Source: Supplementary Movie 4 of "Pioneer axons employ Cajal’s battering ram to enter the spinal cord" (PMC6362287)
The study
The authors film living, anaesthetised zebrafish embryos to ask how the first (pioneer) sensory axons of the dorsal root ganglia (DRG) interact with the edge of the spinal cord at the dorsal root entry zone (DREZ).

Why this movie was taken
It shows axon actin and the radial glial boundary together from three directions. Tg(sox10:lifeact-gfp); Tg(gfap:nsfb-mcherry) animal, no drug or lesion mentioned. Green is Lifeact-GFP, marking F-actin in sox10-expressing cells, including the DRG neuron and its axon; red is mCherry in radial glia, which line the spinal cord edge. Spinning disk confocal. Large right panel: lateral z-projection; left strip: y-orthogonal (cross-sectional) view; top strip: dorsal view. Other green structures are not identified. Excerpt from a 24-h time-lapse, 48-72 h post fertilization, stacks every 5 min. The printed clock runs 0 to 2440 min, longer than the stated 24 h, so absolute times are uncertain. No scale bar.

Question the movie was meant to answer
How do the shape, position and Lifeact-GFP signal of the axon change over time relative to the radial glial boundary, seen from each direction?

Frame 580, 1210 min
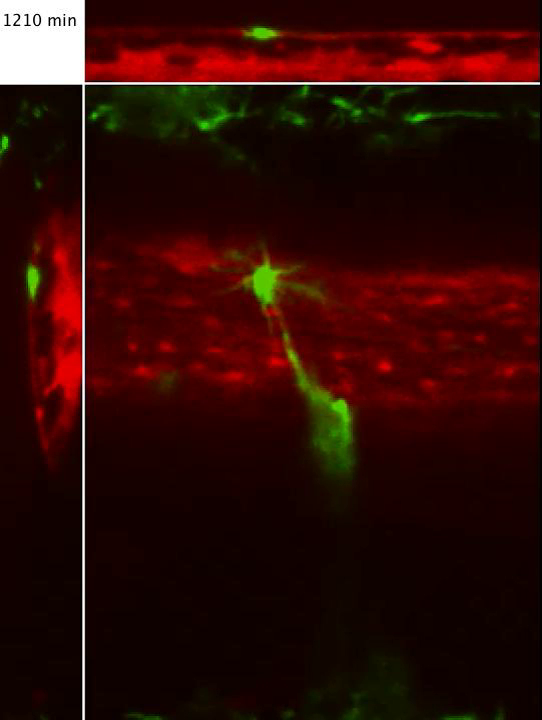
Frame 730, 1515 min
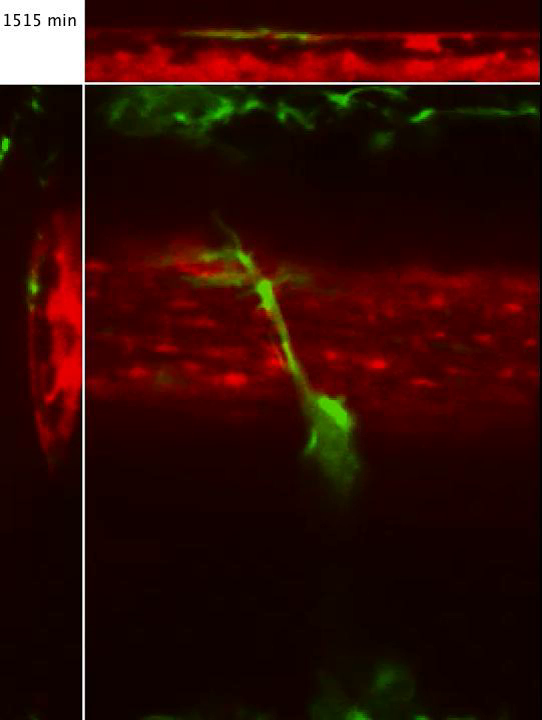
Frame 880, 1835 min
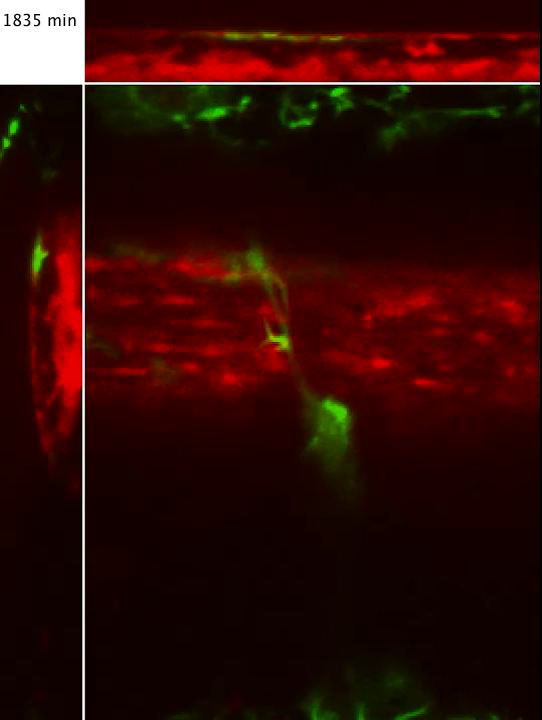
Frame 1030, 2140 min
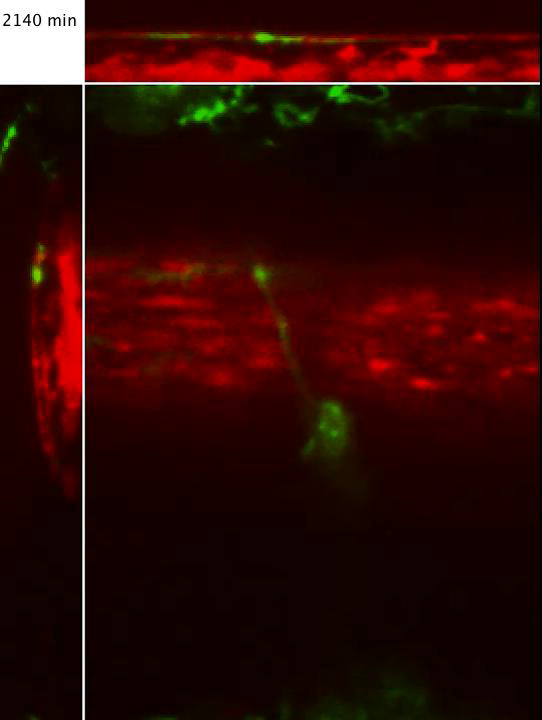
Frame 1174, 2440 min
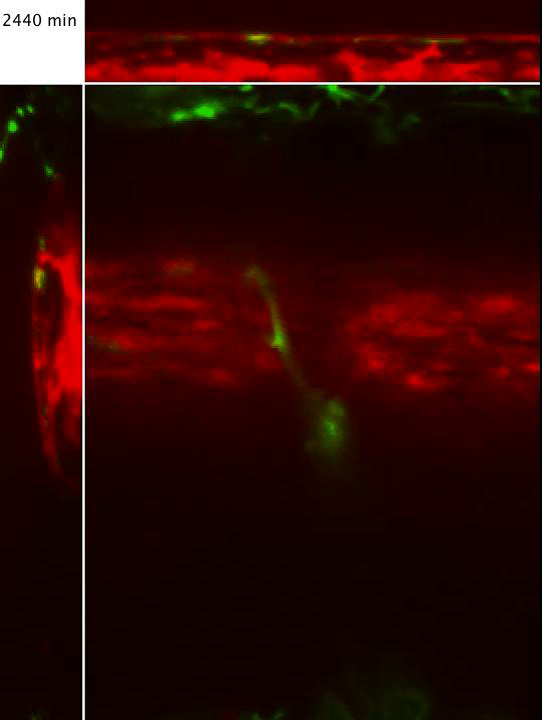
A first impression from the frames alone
One fixed site on the axon shaft repeatedly fires F-actin protrusions, including after a quiet period. Seen: the same stretch of shaft, at nearly constant distance from the cell body, carries a bright node (frame 570), a bulge (604), a small spur (637), the foot of arched strands (671), a loop (805), a spiky focus (838-880), another curved spur (1073) and a lasting swelling (1106-1174). The shaft is smooth there around frames 905-1006. The notes treat these as separate transient events. Inference: the axon may keep a local memory, such as a microtubule defect, an adhesion, trapped mitochondria or a glial contact, that re-nucleates actin. It could be a dormant collateral site or a second, abortive invasion site facing the same piece of glia.

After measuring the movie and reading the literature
A shaft site relights after going dark
Midway along one young sensory axon, a zone about 13 pixels long stays rich in actin and puts out small fingers, goes dark for about 22 images, then relights in the same zone; a second untreated axon in the paper does something similar, but what marks the place is unknown.

What did not hold comes first. The claim that protrusions cluster at one fixed site needs an onset test. With conservatively separated events it is negative (4 of 8 in one window, p=0.40). A fuller test gave p=0.0012, but I built its list by hand and its events are not independent, so I set it aside. No test here can show what marks the site.

What is seen is simpler. A pioneer sensory axon climbs the spinal cord, enters, and leaves a shaft behind. With repeated images removed and the shaft traced, an actin peak lies in one zone about 13 px long in 21 of 21 samples between frames 537 and 897, in 1 of 7, weakly, between 915 and 1023, and in 8 of 8 from 1041 to 1167. Soma and glia barely move. From this zone come spurs, arched strands, a spiky tuft and, after the gap, a curved process. In the gap the node falls from 154 to 9 and later reaches 195. Focus does not jump, but the tip is dim too, so the zone may only have sunk below detection. The gap is about 22 images, 110 min at the stated interval or 280 by the clock.

The first reader's wording needs narrowing. This movie offers one lapse and return, since the node is nearly continuous before it. The zone shifts by up to 12 px. Other sites exist near rows 328 and 365, and the latter makes the longest process.

Among other movies, Movie 2 shows a mid-shaft site that goes smooth and returns, mostly read by eye; automatic onsets put 4 of 6 there and a simple tracker was scattered. Movie 3 lacks such a site. That makes 2 of 3 untreated movies. Lesioned and drug-treated movies could not test it.

The cause is untested. An internal mark and an outside contact are equally open; faint longitudinal lines near the node were noticed afterwards and other lines do not match. A glial tip is less likely, because the shaft beneath goes dark.

The paper measures growth-cone actin; its Fig. 3a and 3f show shaft nodes without comment. The nearest paper opened, on retinal axons, describes actin hotspots at protrusion bases but says re-emergence at the same site was rarely observed. What is left as new is the lapse and return. I rate it a modest new case of a known kind.

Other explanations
1. Outside contact at that height (longitudinal tract, glia, a bend). For: the shaft bends near the node; faint longitudinal green lines lie at similar rows (Movie 4: left 347-351, right 342-350; Movie 2, frames 200-240: left 153, right 141). Against: seen after the fact, very faint, other lines at 329, 368, 379 and Movie 2 right 128 do not match, depth and identity unknown; red at the site does not track the node. About 0.35.
2. Axon-intrinsic zone (RNA granule, mitochondrion, microtubule gap, adhesion). For: known branch-site biology (PMC5563073). Against: no reporter. About 0.35.
3. Leading edge of a climbing sox10+ satellite glial cell. For: Lifeact is in all sox10 cells, glia follow the axon, and a bright patch climbs from y about 400 to 345 over frames 453-600. Against: the shaft below is dark by frame 897 (12 against 154); Movie 2's site predates entry. About 0.2.
4. Second axon or crossing cell. For: double strands at 651-681 and 813-881. Against: they root at the node and vanish. About 0.07.
5. Focus, bleaching, repeated frames, display. Repeats removed, bleaching gradual, red sharpness smooth. About 0.03.
6. Second invasion attempt: untestable, the orthogonal slice passes through the tip.

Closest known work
Nearest paper opened: PMC5563073 (keyword passages), retinal axons in vivo. RNA granules dock at bases of new protrusions, nascent beta-actin forms hotspots at branch points, several filopodia can come from one site. It says emergence, retraction and re-emergence at the same site was rarely observed. Left as new: 1 return after about 22 dark images in a DRG pioneer axon, plus returns in Movie 2; different cell and time scale.
PMC6362287 (source, opened): shaft nodes shown in Fig. 3, not discussed.
PMC5397050 (opened, passages): glia migrate with and ensheath the pioneer axon; supports the glial rival.
Abstracts only, unchecked leads: PMC8899016, PMC6887118 (sensory collaterals, mitochondria), PMC8714070 (branch precursors), PMC3121664 (F-actin in Rohon-Beard axons in vivo).

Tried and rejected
Tests the claim needs: (a) kymograph with position check, run, supports; (b) onset clustering, run, conservative version negative (p=0.40) and the fuller version flawed by a hand-made list; (c) separation of soma from cord as anchor, not possible since neither moves; (d) depth of the node, not possible from the orthogonal slice; (e) identity of the cell, and microtubule, mitochondrial or adhesion reporters, not available; (f) blind detection in other movies, run in Movies 2, 3, 5 with mixed output dominated in 3 and 5 by soma edge and glia; its Movie 4 run failed for memory, so the negatives are weak. Glial red as trigger: no visible link. Focus jump: rejected. Two last literature searches were refused for lack of calls.

